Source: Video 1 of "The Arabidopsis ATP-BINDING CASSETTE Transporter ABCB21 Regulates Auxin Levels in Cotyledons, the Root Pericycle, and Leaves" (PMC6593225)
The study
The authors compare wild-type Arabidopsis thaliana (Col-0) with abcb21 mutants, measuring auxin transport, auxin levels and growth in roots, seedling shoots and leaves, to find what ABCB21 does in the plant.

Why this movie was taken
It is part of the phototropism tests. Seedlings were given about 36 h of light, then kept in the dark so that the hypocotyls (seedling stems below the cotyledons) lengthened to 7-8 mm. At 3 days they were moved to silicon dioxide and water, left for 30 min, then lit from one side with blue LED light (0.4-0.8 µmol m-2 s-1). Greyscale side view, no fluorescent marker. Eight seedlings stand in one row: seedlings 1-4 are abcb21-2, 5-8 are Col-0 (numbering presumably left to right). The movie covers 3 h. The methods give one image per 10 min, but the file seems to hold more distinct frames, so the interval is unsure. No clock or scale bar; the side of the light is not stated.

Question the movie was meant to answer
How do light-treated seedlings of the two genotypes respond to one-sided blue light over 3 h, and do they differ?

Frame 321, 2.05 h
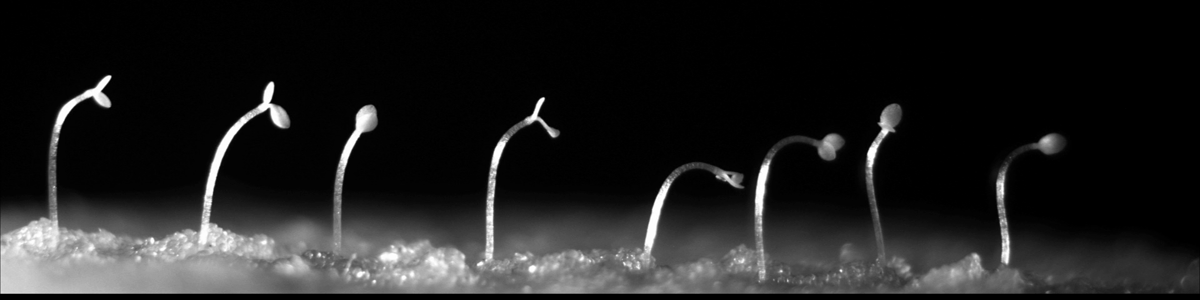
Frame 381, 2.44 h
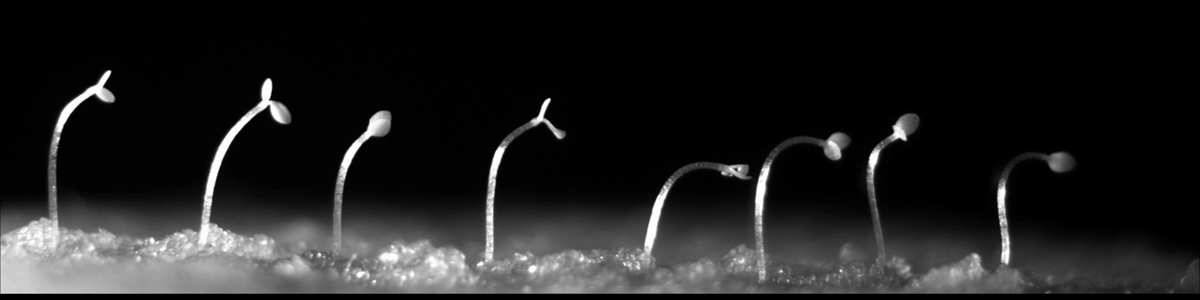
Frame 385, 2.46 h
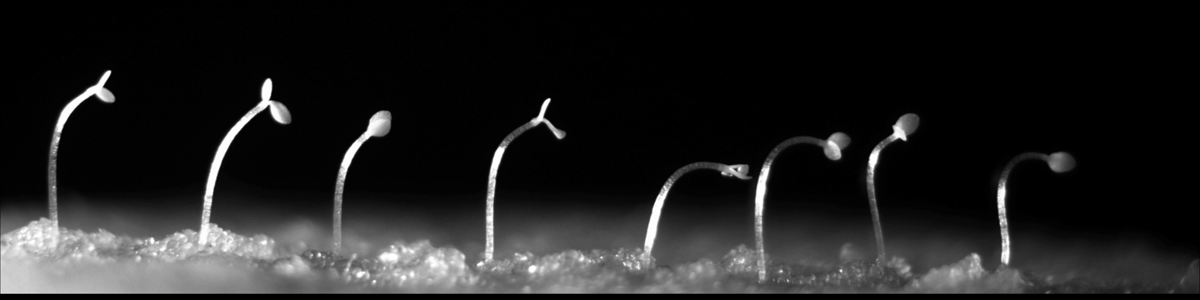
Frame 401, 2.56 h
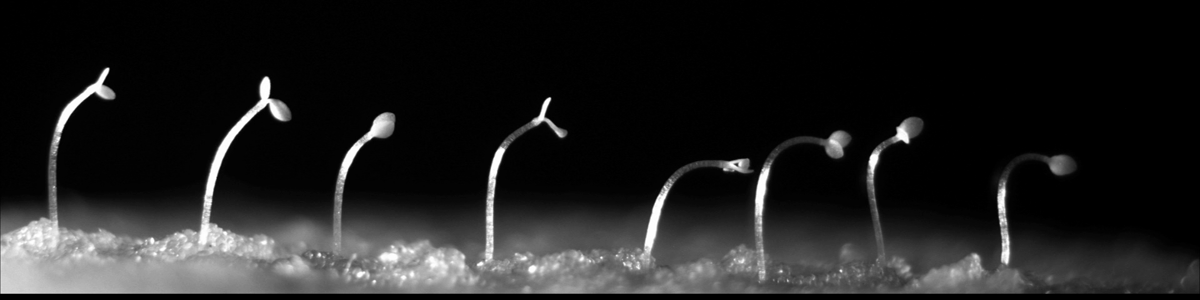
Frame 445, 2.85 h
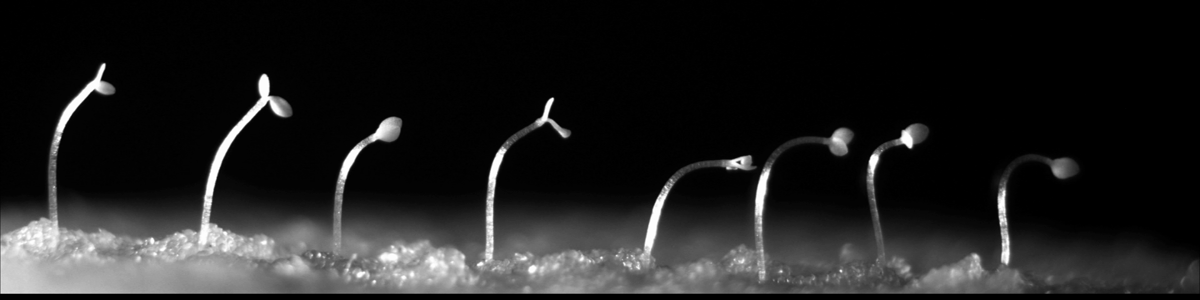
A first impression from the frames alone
Tips at very different angles start to straighten at nearly the same time. Frames: seedlings 1 and 2 peak at only about 60° from vertical, while 5 and 6 peak past horizontal. All four begin to swing back within about 2.05-2.31 h. In the close-up of seedling 2, both cotyledons rotate back with the stem tip, so this is not blade movement or a stem hidden by its cotyledon. Knowledge: gravitropism and autostraightening oppose bending and should depend on angle or curvature; loss of the light gradient should occur only at alignment. Inference: reversal at one time but different angles suggests a timed component, such as adaptation of phot1/NPH3 signalling or decay of the auxin asymmetry. ABCB21 loss does not appear to remove it.

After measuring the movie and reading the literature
Some bent seedlings swing back, not in unison
Four of eight seedlings bending toward blue light began to swing back at nearly the same time although their tips pointed in very different directions, but one only levelled off and three kept bending, so the movie shows no timer shared by all of them.

A hypocotyl bending to light is pulled by three things at once: light, gravity, and its tendency to straighten itself. The first reader saw four seedlings begin to swing back together although their tips pointed in very different directions, and proposed a timed component such as fading phototropin signalling.

The tests that could establish a cause, a clinostat, a straightening mutant, isolated plants and a delayed light onset, cannot be run on this movie, and there is no second movie. What follows is about shape and timing only.

The swing-back is real in four of eight seedlings. The file contains 24 images, each held for 20 frames. Traced stems show seedlings 1, 2, 5 and 6 peaking at 68, 57, 123 and 111 degrees at images 16-17, then losing 20, 17, 31 and 15 degrees. Eight measuring windows agree on the time, and registering the cotyledons gives the same reversal in all four.

The other four speak against a shared timer. Seedling 4 only plateaus, seedling 8 peaks at about image 20-22, and 3 and 7 bend to the end, faster after image 16 than before. The exceptions include both presumed genotypes. One clock for the whole row is excluded and a simple lamp-off event is unlikely; a clock differing between plants, a changed beam, and shading are not excluded. Peak time is unrelated to peak angle across eight plants, which are too few to rule it out. The late plants also have closed cotyledons, and two lean away from the light, so those factors cannot be separated.

The most economical account is overshoot and posture control. In three of the four reversers the apex straightens while the lower stem gains a little tilt, the pattern in the nearest paper opened, Bastien and colleagues. Seedling 5 fits poorly, and the lower stem gains tilt in non-reversers too. A simulation produces equal peak times at 61 and 107 degrees without a timer, but only if light and gravity sensitivities differ together; lower light sensitivity alone delays the peak. Synchrony in four plants thus does not demand a timer, and the mechanism stays open.

The paper does not report the swing-back. Fig 4H plots means rising to 180 min; in this movie late benders cancel the reversal in the mean. Fig 4I appears by eye to show seedlings 6 and 1 near their peak rather than at the movie's end, which suits 10 min per image, but fits to Fig 4H favour 8.0-9.2 min. The Fig S6 drawing could not be opened.

What remains is small: two wild-type and two presumed abcb21-2 seedlings retreat after their peak in an assay summarised as steady bending.

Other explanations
1. Timed loss of phototropic drive (phot1/NPH3 adaptation, decay of auxin asymmetry): the first reader's idea. For: 4 of 8 peak within one image at 57-123 degrees. Against: 3 of 8 keep bending, and s3 and s7 speed up after image 16 (2.0 to 5.1 and 4.3 to 7.4 degrees per image); s8 slows (10.6 to 6.9) but goes on. The exceptions lie in both presumed genotypes. One clock for all eight is excluded; a clock that differs between seedlings is not. No molecular readout. About 12%.
2. Blue light dimmed, stopped or moved near image 16-18 (near 180 min on the 10 min clock). Potato shoots start straightening after about 20 min of darkness. For: four reverse, one plateaus and two accelerate at about the same time. Against: s3, s7, s8 keep bending for 5-7 images and image brightness has no step, though the blue lamp need not appear in the image. Simple switch-off is unlikely; a changed beam is not excluded. About 8%.
3. Mutual shading in a row lit from the right (side inferred from bending). For: s8's head sinks about 35 px between images 8 and 20, about when s7 accelerates. Against: does not by itself explain why s5 and s6 reverse together. Untested. About 8%.
4. Developmental state: the three exceptions have closed cotyledons and short stems; the other five are open or parted. Post hoc, 3 against 5, and confounded with starting lean (two of the three lean away from the light). About 7%.
5. Drift, blade movement or tracing error as cause of the reversal: excluded for s1, 2, 5, 6.

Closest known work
Nearest: PMC4332863 (opened in passages), Bastien et al. 2015. Same: light, gravity and proprioception act together, curvature concentrates toward the base while the apex straightens, and the tip settles at a photogravitropic equilibrium angle. Differs: model with coleoptile data; no abcb21, no Arabidopsis reversal times. What is left as new is only that 4 of 8 individual de-etiolated seedlings, two of each presumed genotype, do this in continuous weak blue light.
PMC4909813 (opened in passages): potato shoots hold horizontal for hours in blue light and straighten after it is off. Differs: no swing-back in continuous light.
PMC4786545 (opened in passages): etiolated Arabidopsis on silicon oxide, 0.5 umol blue, measured every 10 min; about 70 degrees at 3 h as group means. Same kind of assay; no reversal in the passages read.
PMC3110179 (opened in passages): phototropic time course of wild type and abcb19; no reversal in the passages read.
PMC5215551, PMC12455371, PMC12012688 (commentary on gravitropic overbending in kipk): opened in passages; nothing on synchronous reversal.
PMC9176221 and other NPH3/RPT2 adaptation papers: only search openings seen. Older Arabidopsis curvature-kinetics papers were not found by the searches, so prior description there is not excluded.

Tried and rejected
Blade movement as cause: rejected for s1, 2, 5, 6; stem and cotyledons rotate together. Camera drift: translation only. Simple light-off: unlikely, 3 of 8 keep bending. Peak time scaling with peak angle: not seen (rho -0.01, n = 8), too few seedlings to exclude it. Basal rise as a mark of straightening: dropped as specific evidence, because non-reversers show it too. Frame interval from Fig 4H: inconclusive. Model timing being generally independent of angle: refuted by my own simulation. Calling five seedlings 'swinging back': corrected to four, s4 only plateaus. Numerical matching of Fig 4I was not done; Fig S6 drawing not available.

